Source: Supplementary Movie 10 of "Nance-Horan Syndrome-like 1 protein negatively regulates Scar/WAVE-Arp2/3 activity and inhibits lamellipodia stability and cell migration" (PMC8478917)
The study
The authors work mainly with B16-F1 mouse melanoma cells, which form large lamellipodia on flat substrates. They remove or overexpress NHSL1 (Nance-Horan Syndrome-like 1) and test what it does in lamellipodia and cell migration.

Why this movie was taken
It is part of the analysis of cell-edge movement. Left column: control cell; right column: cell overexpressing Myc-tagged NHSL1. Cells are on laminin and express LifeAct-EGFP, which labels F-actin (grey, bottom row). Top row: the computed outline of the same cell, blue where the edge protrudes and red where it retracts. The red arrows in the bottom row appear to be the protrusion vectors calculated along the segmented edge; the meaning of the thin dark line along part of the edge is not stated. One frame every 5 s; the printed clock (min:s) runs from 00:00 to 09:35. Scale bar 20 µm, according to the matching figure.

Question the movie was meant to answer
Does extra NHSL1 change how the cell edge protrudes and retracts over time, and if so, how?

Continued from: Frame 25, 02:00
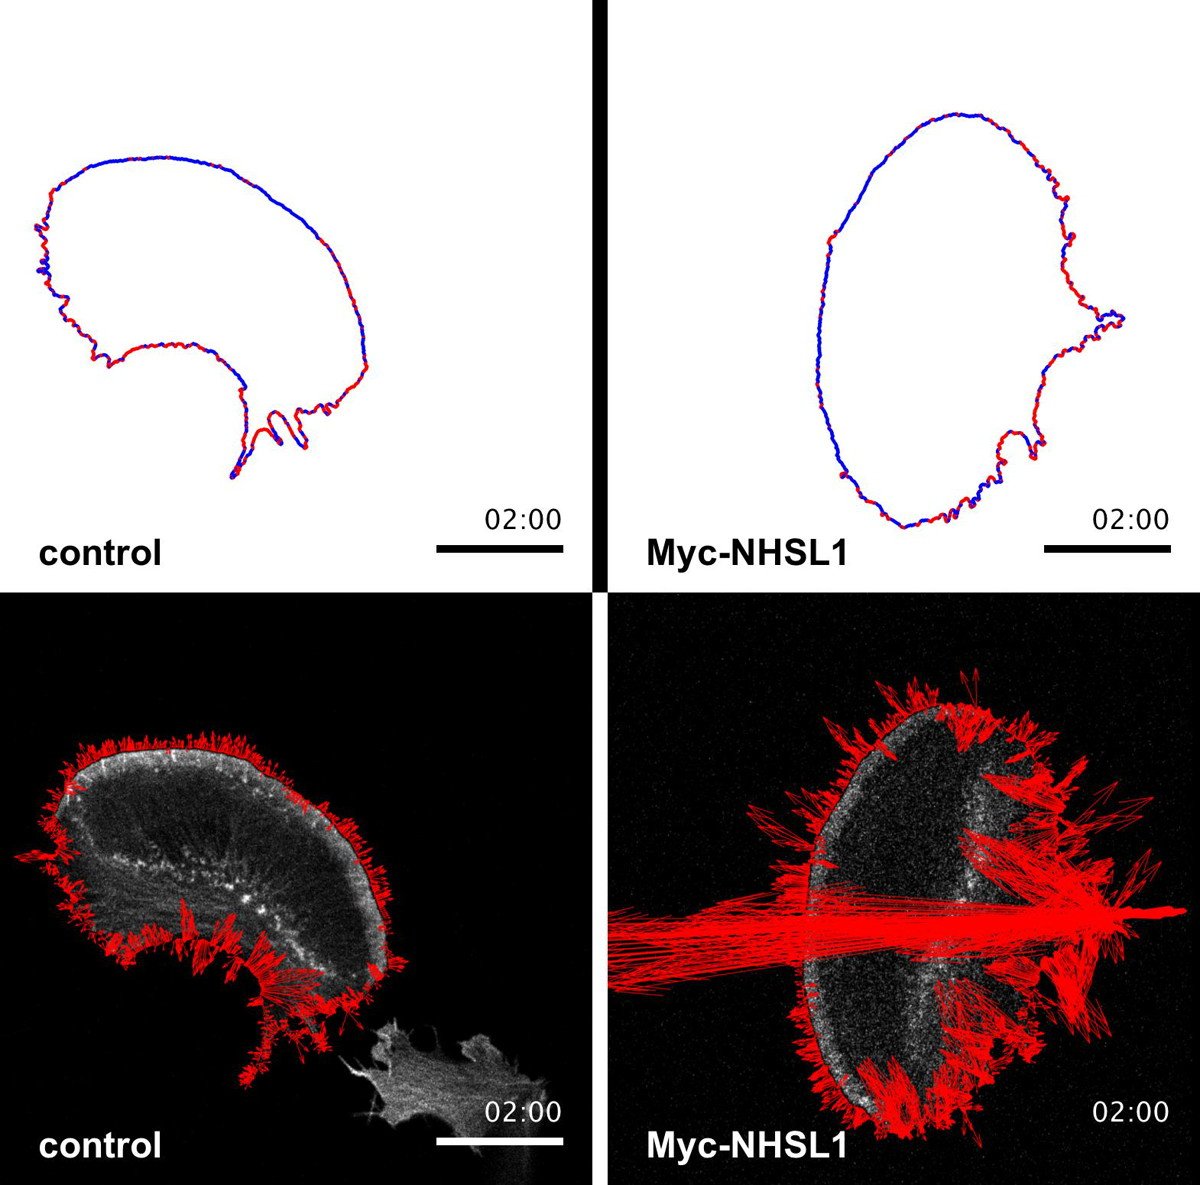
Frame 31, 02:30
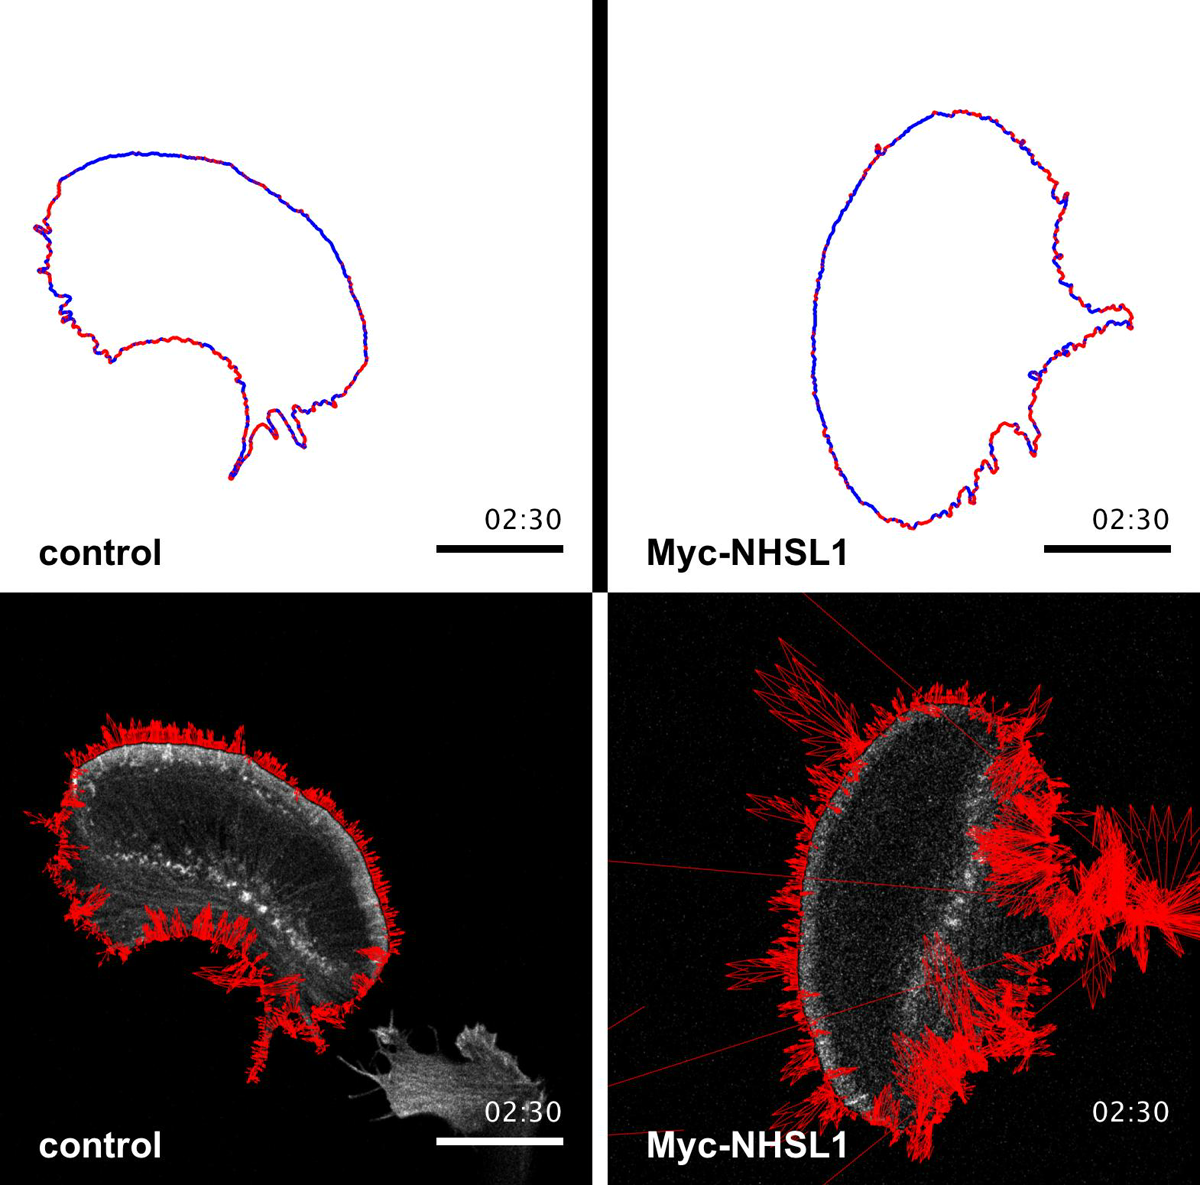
Both cells keep crawling, and over 30 s the control cell begins to lose one end of its lamellipodium. Its crest and forward flank advance alike, by about 0.6–0.8 µm, but the opposite shoulder draws in by about 0.4 µm, and up to 0.8 µm. The dense F-actin band has gone from that shoulder's edge, where actin puncta now stand out. Actin assembly there has probably fallen behind retrograde flow and contraction, so protrusion is being restricted to the rest of the front.

The Myc-NHSL1 front gains a similar 0.7–1.1 µm, giving no sign yet that extra NHSL1 slows protrusion. It scores as long protruding stretches with small, shifting interruptions.

The control's concave rear follows by roughly 0.5–1 µm, probably helped by myosin contraction, which is not labelled. Its tether tip stays put, so that adhesion still holds. The Myc-NHSL1 cell's lower rear edge forms small scallops next to its pointed corner, one drawing in by up to 2 µm while the corner stays put, as expected of contractile edge held by a remaining adhesion.

The Myc-NHSL1 tail again switches between longer and shorter tracings by up to about 10 µm, which supports intermittent detection and not adhesion release.

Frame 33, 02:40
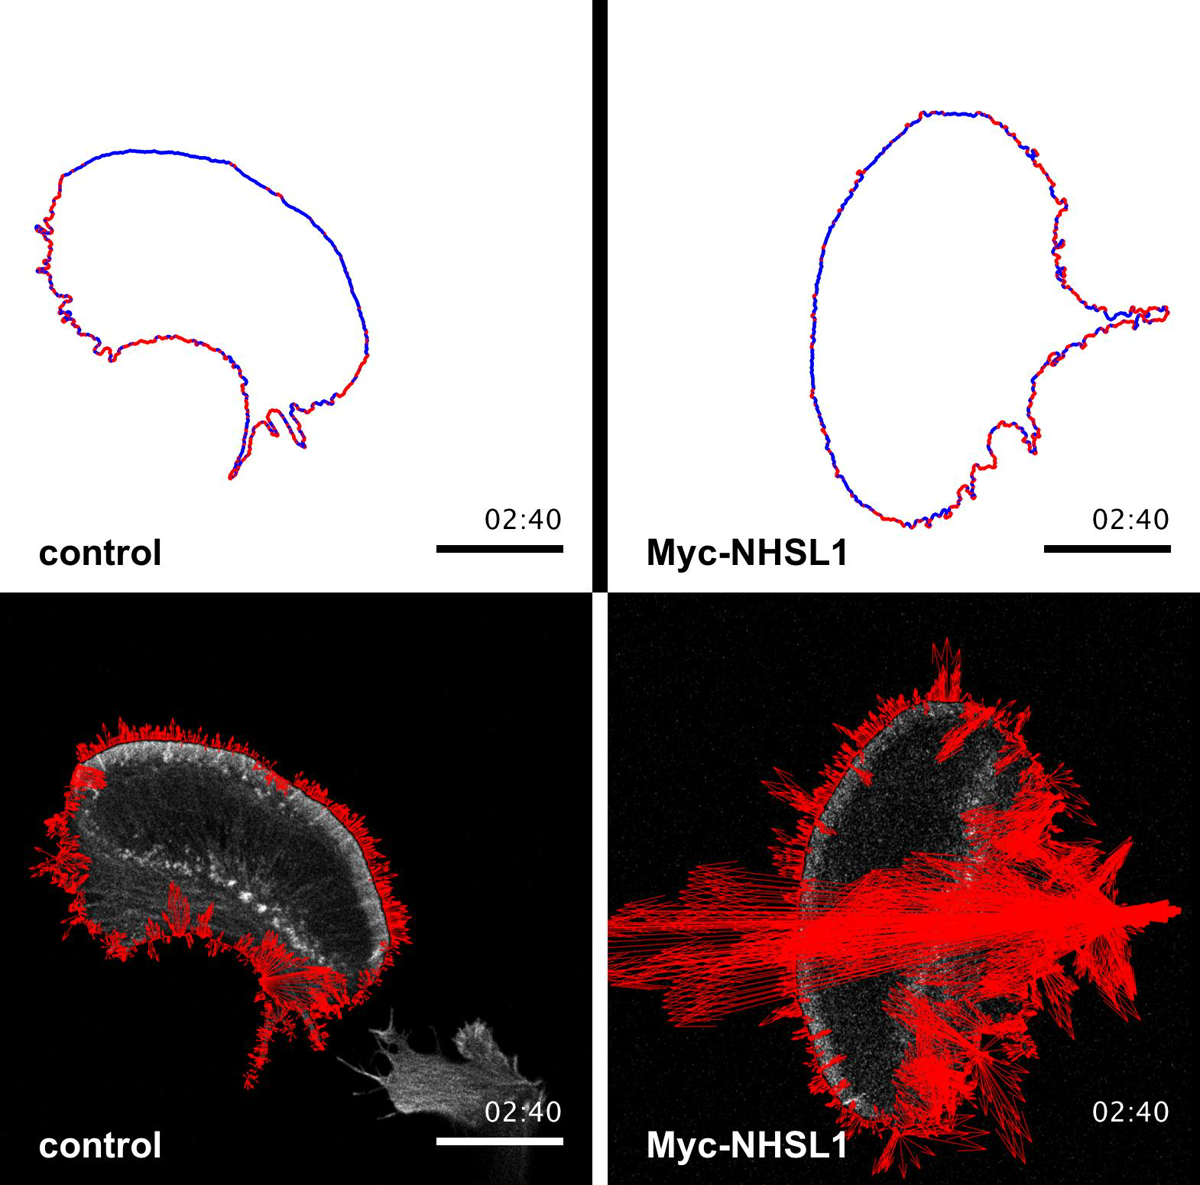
Both cells keep crawling slowly without changing mode. Over 10 s the control crest gains about 0.3–0.4 µm and the middle of the Myc-NHSL1 front perhaps 0.2 µm, a difference too close to the measurement limit to mean a speed effect. The F-actin bands stay intact, and the control's tether tip does not move, so its adhesion still holds.

The control front scores as nearly unbroken protrusion along the crest and the forward flank by 02:40, parted by a short retracting stretch. The Myc-NHSL1 front is more interrupted, but one interruption looks false: a bump of about 1 µm on its upper front at 02:30 is gone at 02:35, when large inward vectors appear there, with no matching F-actin spike. Such flicker would make its pushing look less steady than it is.

The Myc-NHSL1 tail's traced length is unchanged at 02:35, then about 6 µm longer at 02:40, as cell-spanning vectors return. That fits renewed detection of the dim tail better than growth.

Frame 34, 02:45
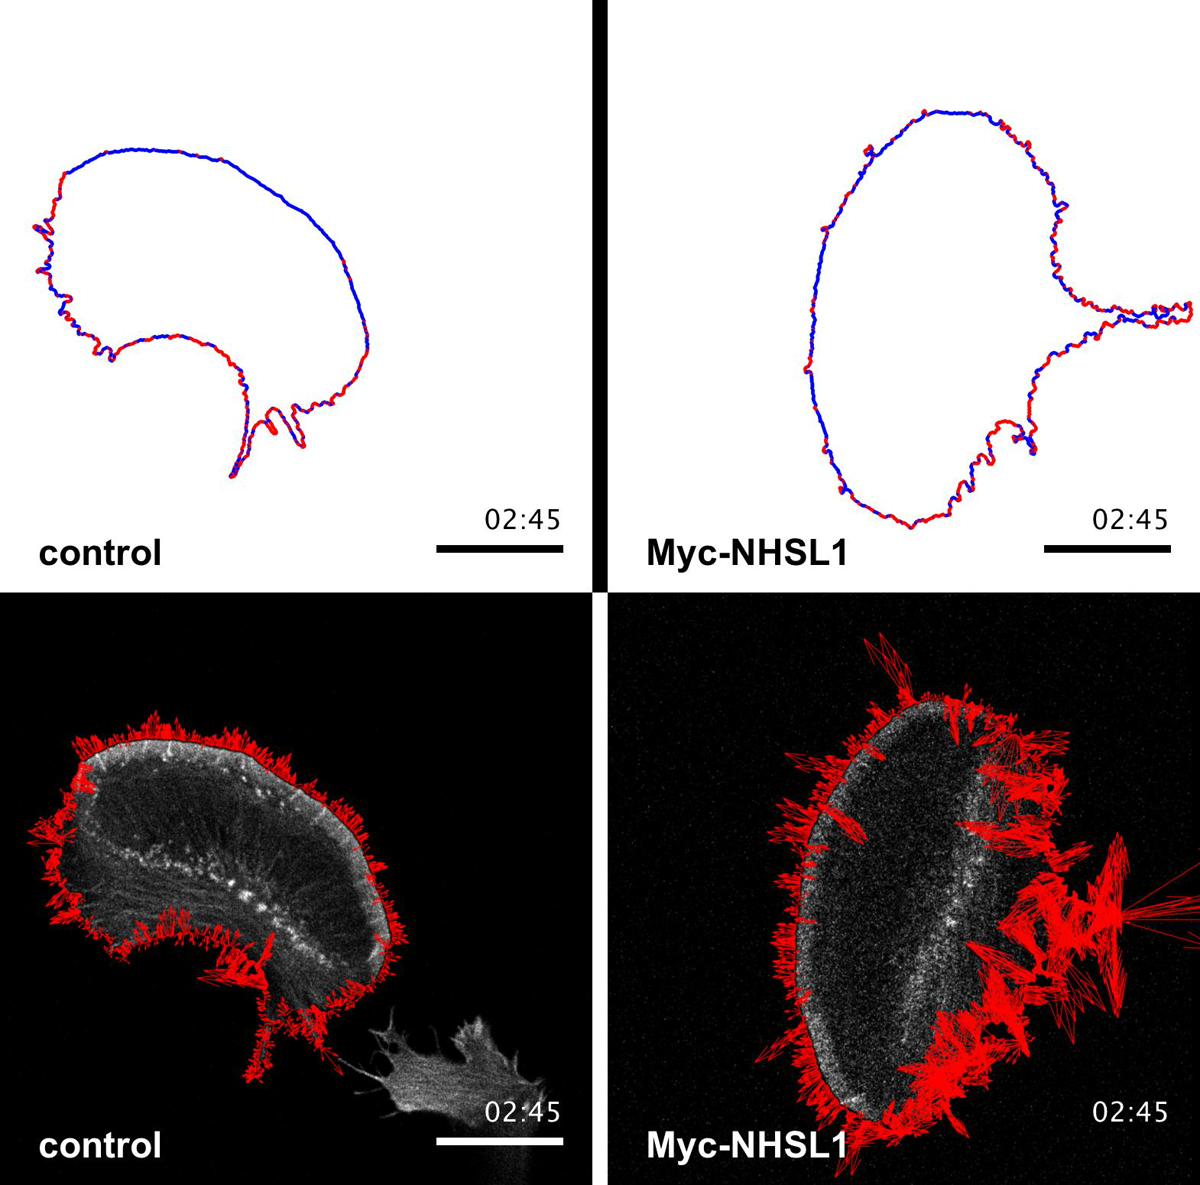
Neither cell visibly changes how it crawls in these 5 s. Each front gains about 0.2 µm at most, below what can be trusted by eye, while both lamellipodial F-actin bands persist and the control's rear tether stays anchored.

The control crest still scores as almost unbroken protrusion, with more mixing low on its forward flank. The Myc-NHSL1 cell also protrudes along most of its front. Its interruptions cluster around new bumps of roughly 1 µm, including one on the upper front with no matching F-actin spike, so they are probably tracing noise from the dim edge and not failures of actin-driven pushing.

As the cell-spanning vectors vanish, the Myc-NHSL1 cell's row of actin puncta is visible again, running roughly parallel to the front ahead of the cell body. Its front-to-rear actin organisation therefore remains intact. The traced tail is about 3–4 µm longer, again more likely recovered detection than growth.

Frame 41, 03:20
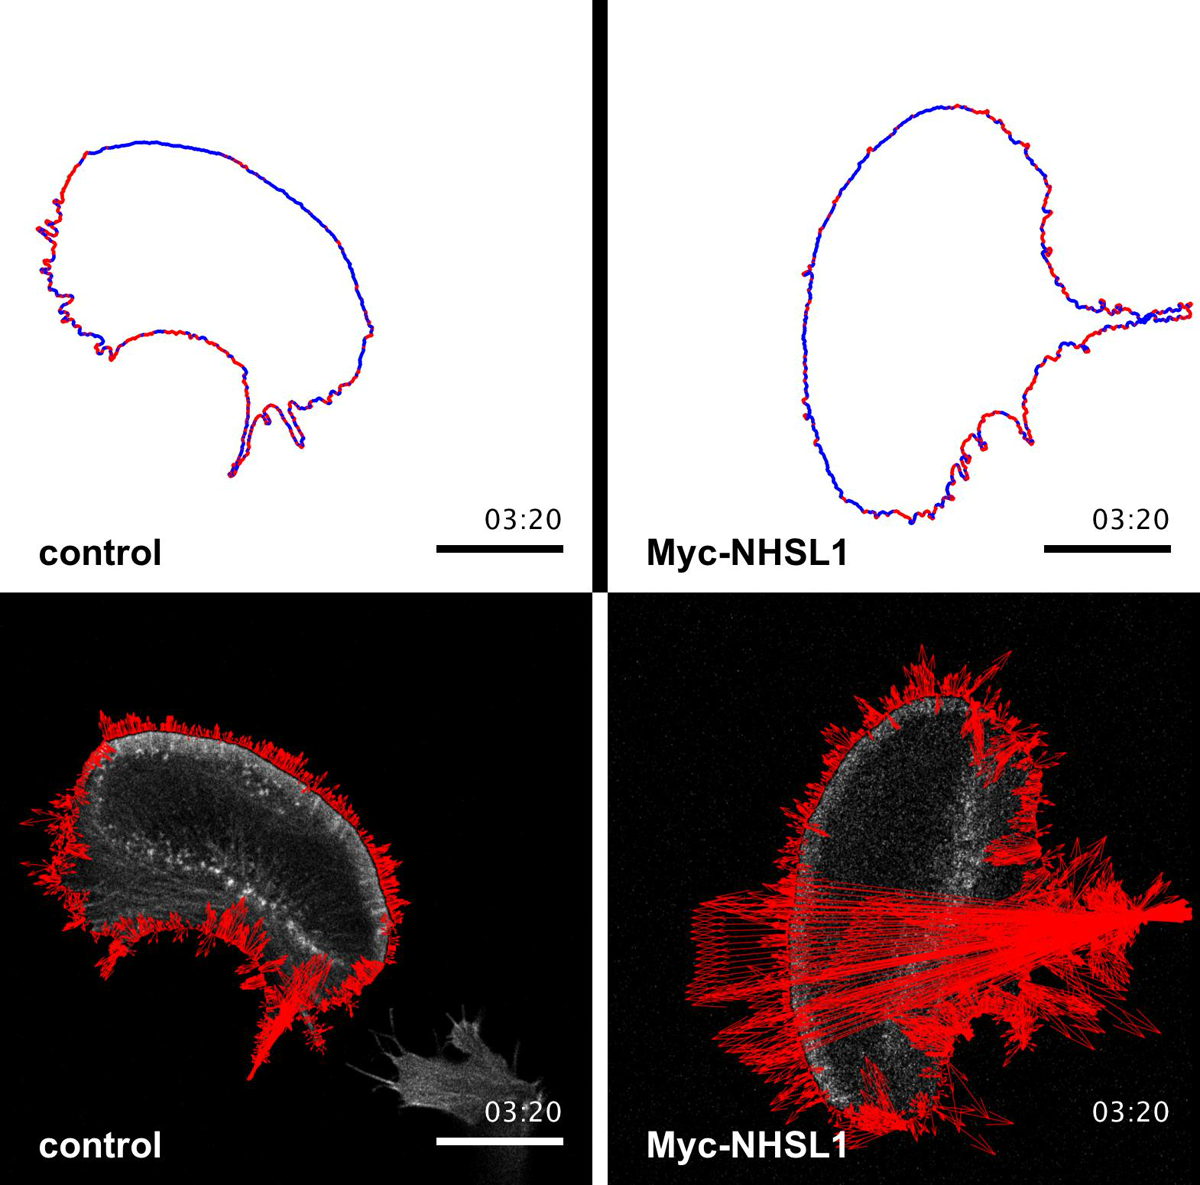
Both cells keep crawling, and 35 s is long enough to see front and rear moving together. The control crest and the Myc-NHSL1 cell's middle front each advance about 1 µm, so extra NHSL1 shows no clear effect on protrusion speed over this interval. Each front also scores mostly as protruding, consistent with actin assembly keeping a small lead over retrograde flow.

The control cell goes on losing one shoulder of its front: that lateral edge draws in by another 0.5–1 µm while the crest beside it advances, and the end of the dense F-actin band shifts further up toward the crest. Weaker actin assembly or local contraction there narrows the sheet and shifts pushing toward the opposite flank. The concave rear follows by about 1 µm, and the tether tip stays anchored.

The Myc-NHSL1 cell's rear draws in on both sides of its tail. The upper rear edge pulls forward by about 1.5 µm, and the scallop on the lower rear edge deepens, with parts moving by up to 3–4 µm beside a pointed corner that shifts much less. That shape suggests contractile edge between remaining adhesions. The tail tracing loses about 10 µm at 02:55 and regains it by 03:00, again arguing against release.

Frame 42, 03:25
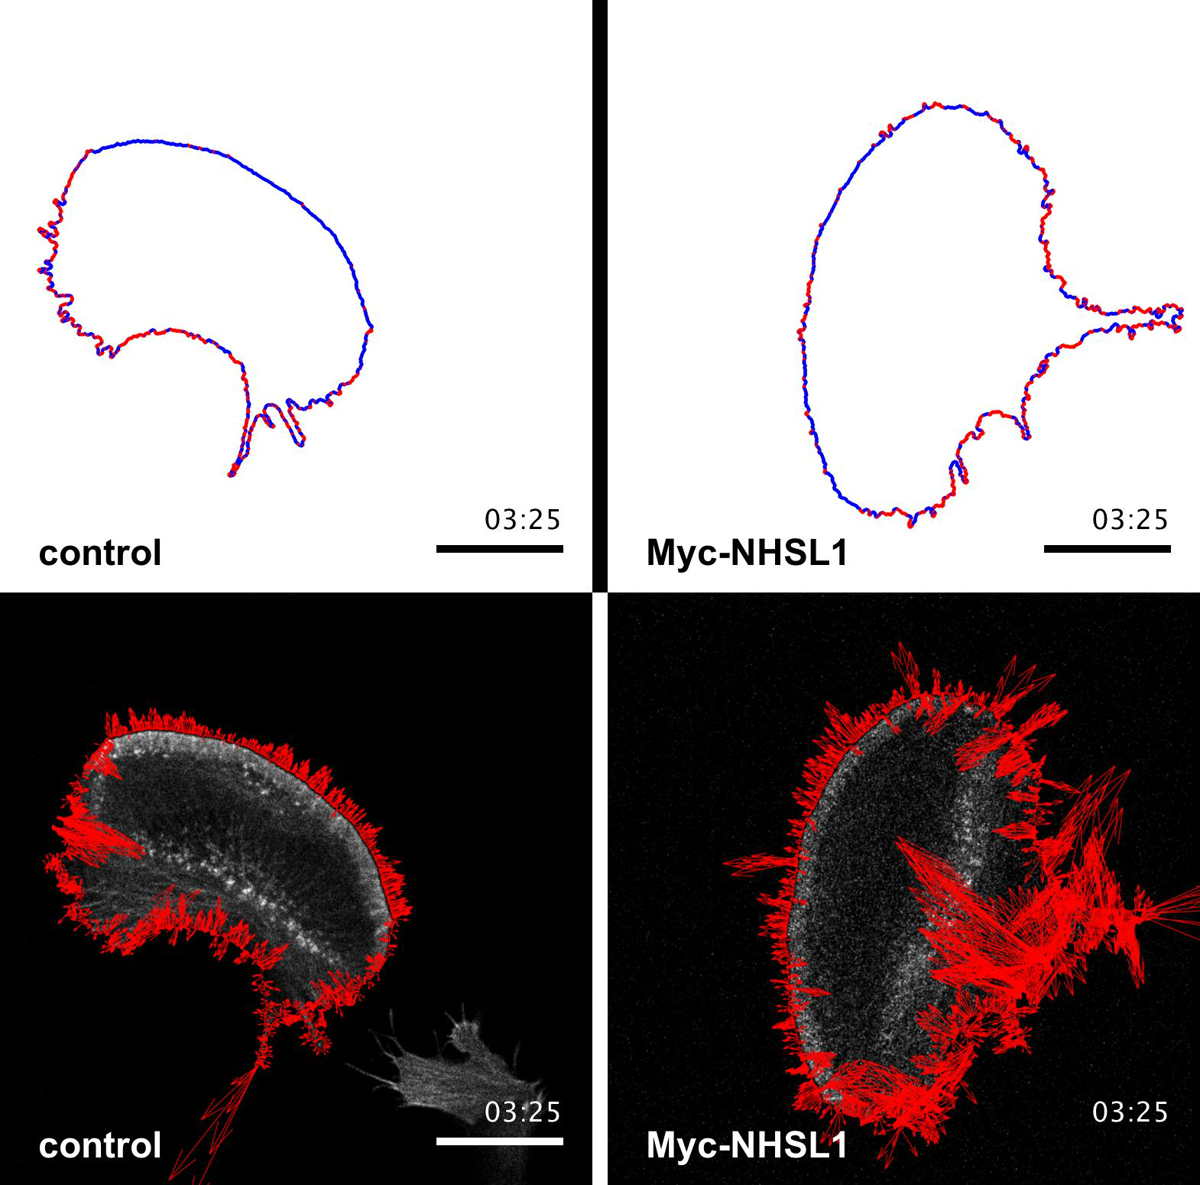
Neither cell changes how it crawls in these 5 s. Each front moves by no more than about 0.2–0.4 µm, near the measurement limit, and both keep their lamellipodial F-actin bands. The control crest and forward flank score as almost unbroken protrusion, as expected if actin assembly still leads retrograde flow there. The opposite shoulder remains mixed to retracting but draws in no further by eye, so its narrowing is slow at most. The control's tether tip stays put despite long vectors drawn from it, so its adhesion is holding.

The Myc-NHSL1 front also protrudes along most of its length, with short interruptions and small bumps that have no matching F-actin spikes. This still favours tracing noise over stalled pushing. As the cell-spanning vectors disappear, its row of actin puncta is again visible in the same place ahead of the cell body, so the internal actin layout is stable. The tail is traced about 1 µm shorter, within its usual flicker, and shows no release.

